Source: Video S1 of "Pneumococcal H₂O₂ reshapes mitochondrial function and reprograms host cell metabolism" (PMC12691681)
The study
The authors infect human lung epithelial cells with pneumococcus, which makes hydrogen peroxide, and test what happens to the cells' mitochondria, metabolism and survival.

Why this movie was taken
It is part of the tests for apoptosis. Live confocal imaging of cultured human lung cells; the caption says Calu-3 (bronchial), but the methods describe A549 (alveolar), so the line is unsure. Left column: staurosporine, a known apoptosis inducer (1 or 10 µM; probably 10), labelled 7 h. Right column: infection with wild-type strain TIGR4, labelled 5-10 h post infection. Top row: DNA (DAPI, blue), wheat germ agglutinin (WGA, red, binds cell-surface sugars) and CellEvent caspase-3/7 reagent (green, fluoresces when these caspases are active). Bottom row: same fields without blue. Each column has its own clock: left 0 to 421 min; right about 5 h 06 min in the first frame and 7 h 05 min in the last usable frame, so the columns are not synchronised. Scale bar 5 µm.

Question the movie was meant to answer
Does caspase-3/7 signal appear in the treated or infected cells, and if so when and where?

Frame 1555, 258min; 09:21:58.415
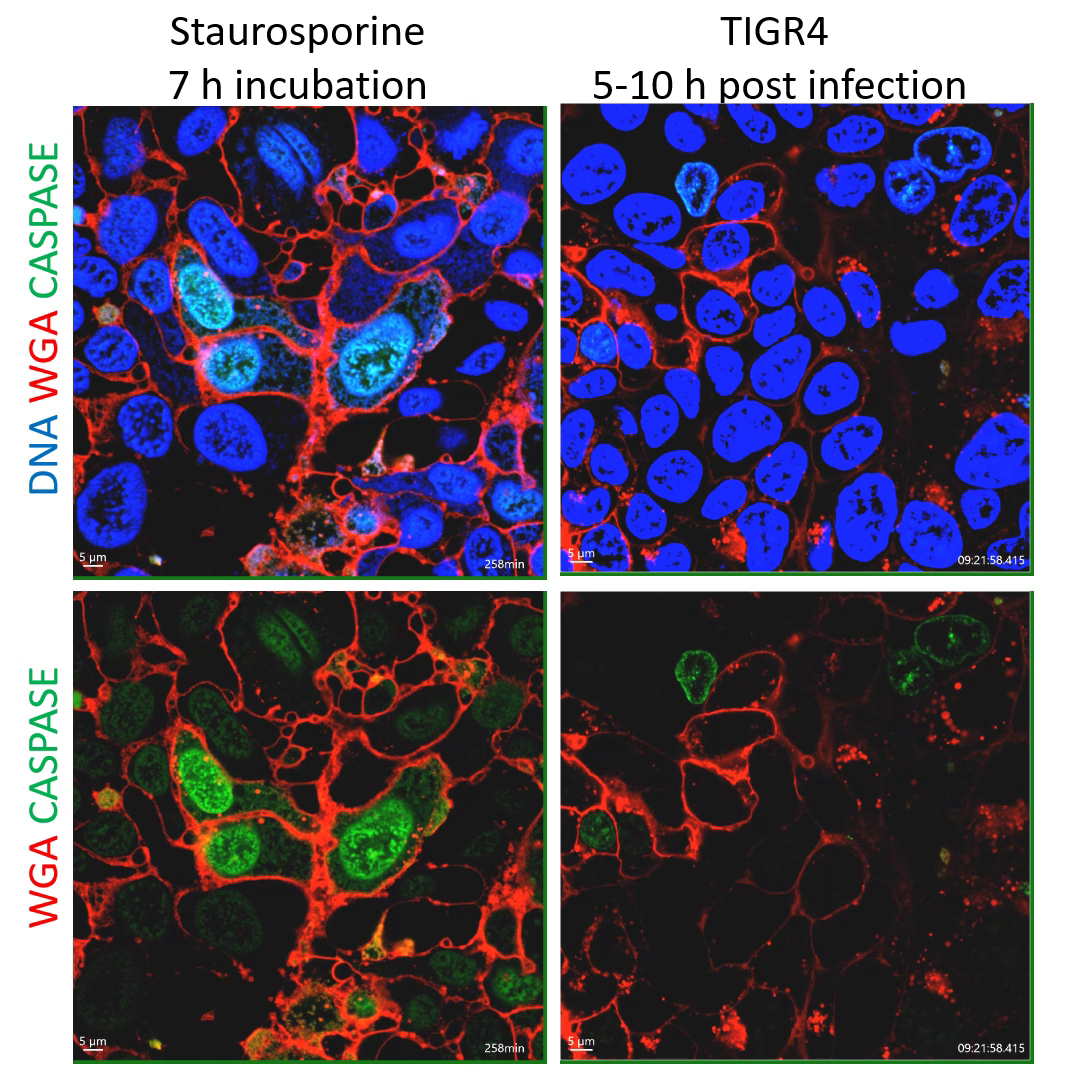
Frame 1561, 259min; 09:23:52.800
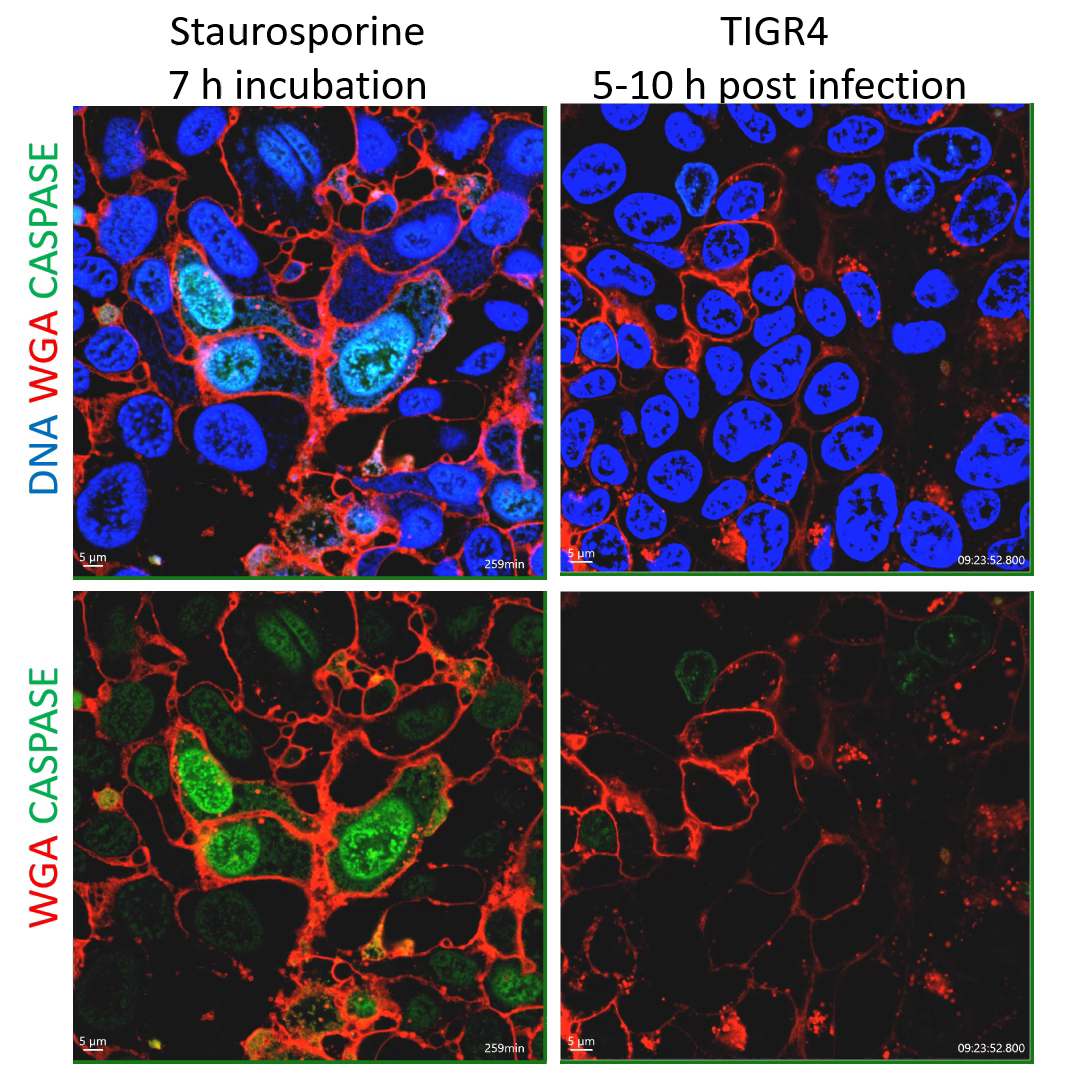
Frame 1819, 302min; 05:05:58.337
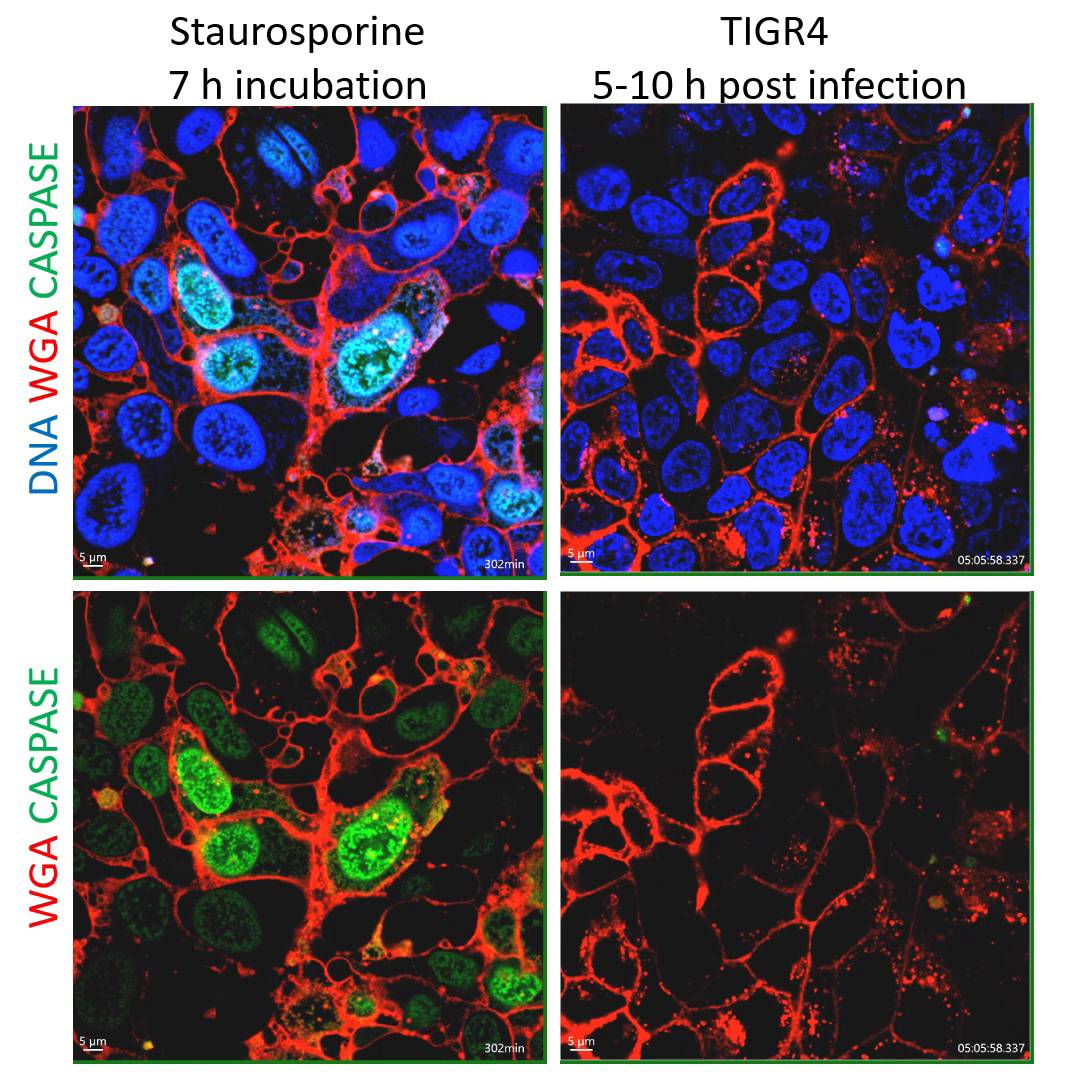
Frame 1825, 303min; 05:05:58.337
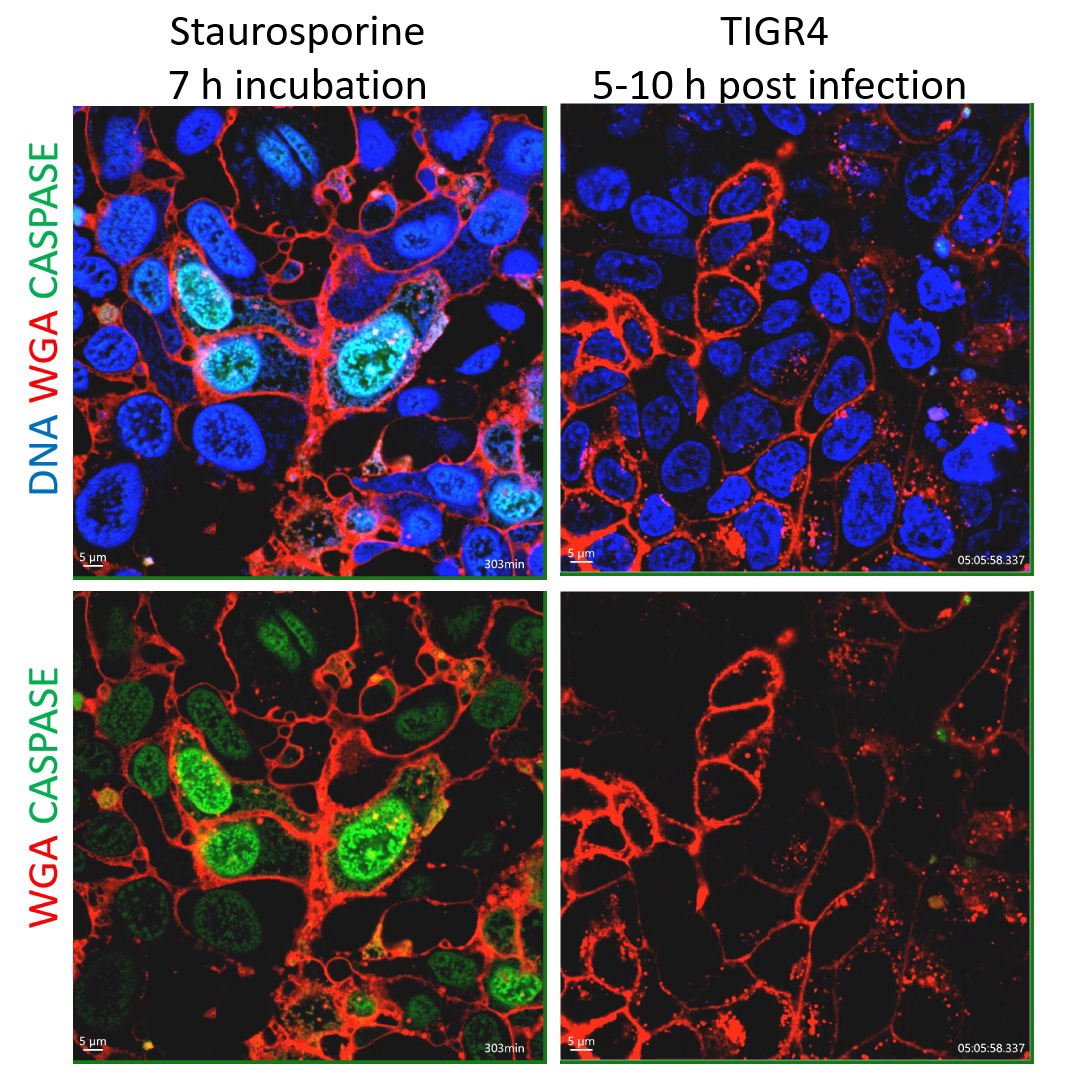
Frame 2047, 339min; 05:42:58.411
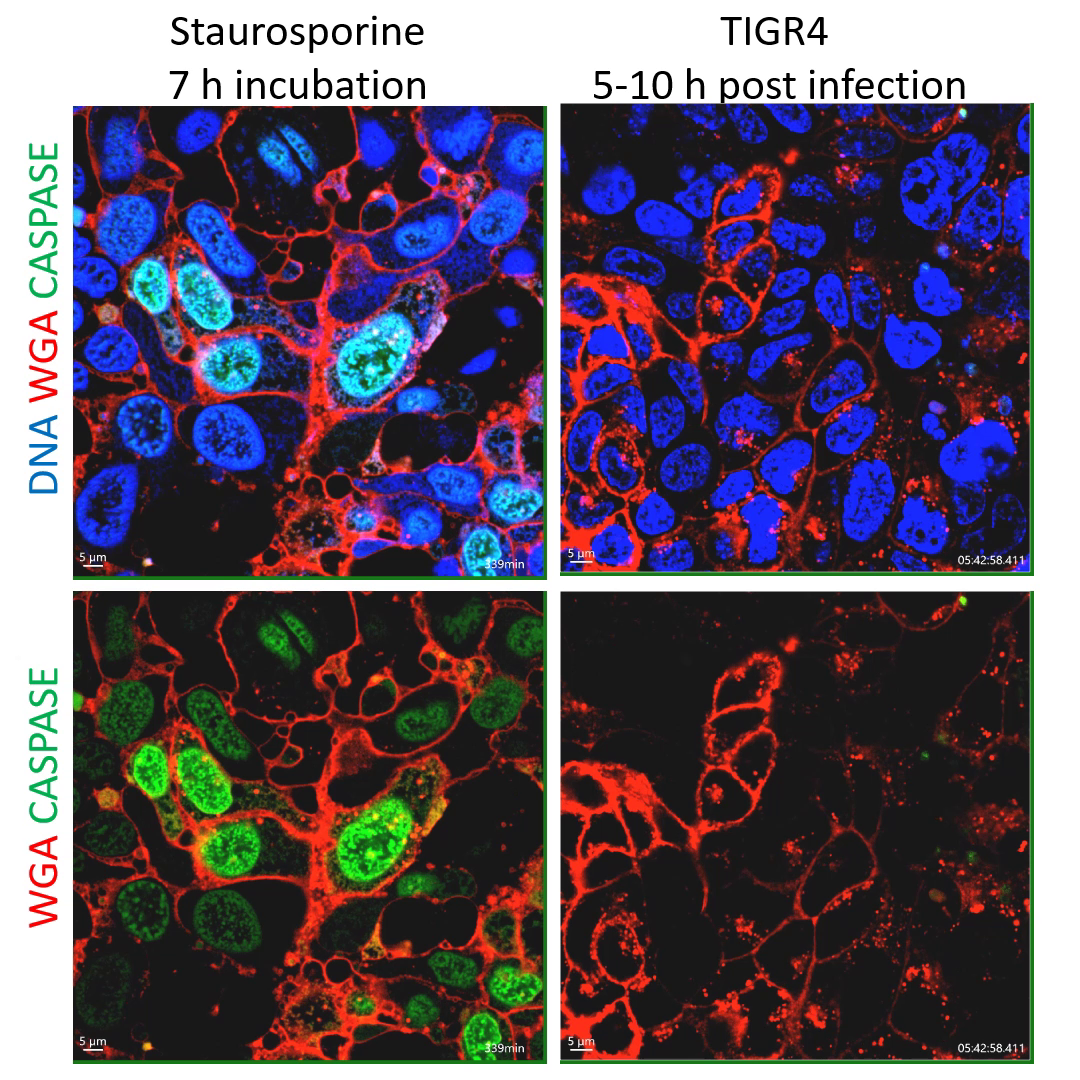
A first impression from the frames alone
Sharp caspase-3/7 jumps coincide with cells becoming leaky to DNA stain and WGA. In several cells (about 232-237, 254-261, 312-317, 348 and 401-406 min) nuclear caspase signal jumps after a long faint phase. Cytoplasmic DNA stain rises in the same minutes in some of them, and WGA enters at the jump or soon after. WGA cannot cross an intact membrane, so these cells lose their barrier near the moment the reporter seems to fire. Inference: either executioner caspases open the membrane (for example through gasdermin E), or leakage comes first and lets reporter in, so the jump overstates how sharply caspases switch on. This matters for any use of this reporter as a clean apoptosis clock.

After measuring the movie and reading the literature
Caspase dye jumps while some dying cells leak
In staurosporine-treated lung cells, 5 of 8 steep jumps of a caspase dye came with signs of a leaking outer membrane, and in 3 of the 8 the dye lit one edge of the cell before the nucleus; whether leaks cause such jumps was not tested.

The tests that would settle cause (caspase inhibition, an independent sensor, gasdermin E or NINJ1 loss) cannot be run on a movie, and a uniform test of the leak-first idea failed in 5 of 8 cells.

Staurosporine-treated lung cells were filmed with a caspase-3/7 reporter, DAPI and the lectin WGA in the medium. The first reader saw reporter jumps in cells that became leaky. The jumps are real. Eight nuclei, the five named and three more, rose slowly (0.15-0.78 units per minute) and then jumped at 8-29 units per minute, at different times between 233 and 413 min. Different times and cell-shaped boundaries argue against a focus change.

Leak signs came with 5 of the 8. DAPI rose around C, E and F; WGA entered C, D and E, reached A late and F only slightly. In N81 and N77 neither rose clearly, and in N72 the DAPI result depends on the mask.

Where the green starts differs. In A and D, patches of cytoplasm at one end lit up about 1.7 min before the nucleus; in C, a blister led by about half a minute. In E, F, N72, N81 and N77 no patch led, and in F all 17 lagged. DAPI preceded nuclear green by about a minute in F, matched it in E, and came later in A.

More evidence against a general rule: the lower-left nucleus L56 and cell B rose quickly with little or no entry, and B gained cytoplasmic green with no DAPI or WGA change. A nucleus in the TIGR4 column rose about 10 units per minute with no WGA rise. By flow, most reporter-positive staurosporine cells exclude SYTOX, and 41% of EF3030-infected cells are SYTOX-positive but reporter-negative.

So the coincidence is partly confirmed; the claim that leak produces the jump is not. For A, D and C, local entry of dye on top of existing caspase activity is about even odds: diffusion evens out executioner caspase activity in HeLa cells, so an edge-first front is unexpected from activation alone. But a patch of cytoplasm moving into the single plane is not excluded. As the general cause of steep jumps I give leak about 20% and a fast caspase burst about 60%.

The paper does not report this timing in the passages, Figs 7, S4 and S5 read. The nearest paper opened, PMC8720079, shows graded membrane opening in apoptotic cells by flow. What remains new is single-cell timing of this reporter against dye entry, in one field.

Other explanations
1. Fast executioner caspase burst, with leak as a consequence or close companion. For: nucleus first or equal in 5 of 8; B, L56, N77 and the TIGR4 nucleus jump without clear DAPI or WGA entry; 61.9% of staurosporine cells are reporter-positive and SYTOX-negative by flow. Against: edge-first front in A, D, C; DAPI half-rise about 1 min before green in F. About 60% as the general cause; gasdermin E or NINJ1 untested.
2. Entry of already cleaved dye from dead neighbours, no caspase needed in that cell. For: edge-first entry. Against: nuclei already rising; SYTOX+ caspase- cells in infected wells (other medium). About 10%; not separable from the narrow reading here.
3. Focus, drift or splice. Against: steps at different times, cell-bounded, persistent; in nucleus 52 an object did come into plane and was dropped. About 5%. The cytoplasm of a cell can also enter the plane, which cannot be excluded for the three edge-first cells.
4. DAPI bleed-through. Against: B early has blue 84 with green 4. Very unlikely.

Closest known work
Nearest opened: PMC8720079 (passages). Same: graded, size-dependent membrane opening in apoptotic cells, partly before SYTOX Blue. Differs: L929, anti-Fas, population dextran flow, no caspase-reporter timing, no entry site. Left as new: single-cell timing of a caspase reporter step against DAPI and WGA entry, and edge-first reporter signal in 3 of 8 cells.
PMC8289853 (opened, passages): two DNA dyes enter at different times by gasdermin E status; not a caspase reporter.
PMC2831829 (opened, passages): effector caspase activity homogeneous in HeLa.
PMC12697764 (opened, passages): secondary necrosis without need for gasdermin E.
PMC5216131, PMC10657445, PMC6123436: abstracts only (caspase-3 cleavage of gasdermin E; NINJ1; NucView488 protocol).
Searches 17, 25, 26, 33, 39 gave no abstract on a reporter step at a leak site; weak evidence of absence.

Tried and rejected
Every jump goes with leak: rejected (5 of 8 steep jumps; B and L56 also rise fast without clear entry). Edge-first as the rule: rejected, 3 of 8. DAPI generally before green: rejected; clear in F, equal in E, later in A. WGA always at the jump: rejected; A lags, F barely fills. Cytoplasmic green as proof of leak: rejected by B. N72 DAPI: the sign depends on the mask. Nucleus 52: object entering plane. Automatic segmentation split nuclei and was regrouped by hand. The first grouped analysis failed on memory.

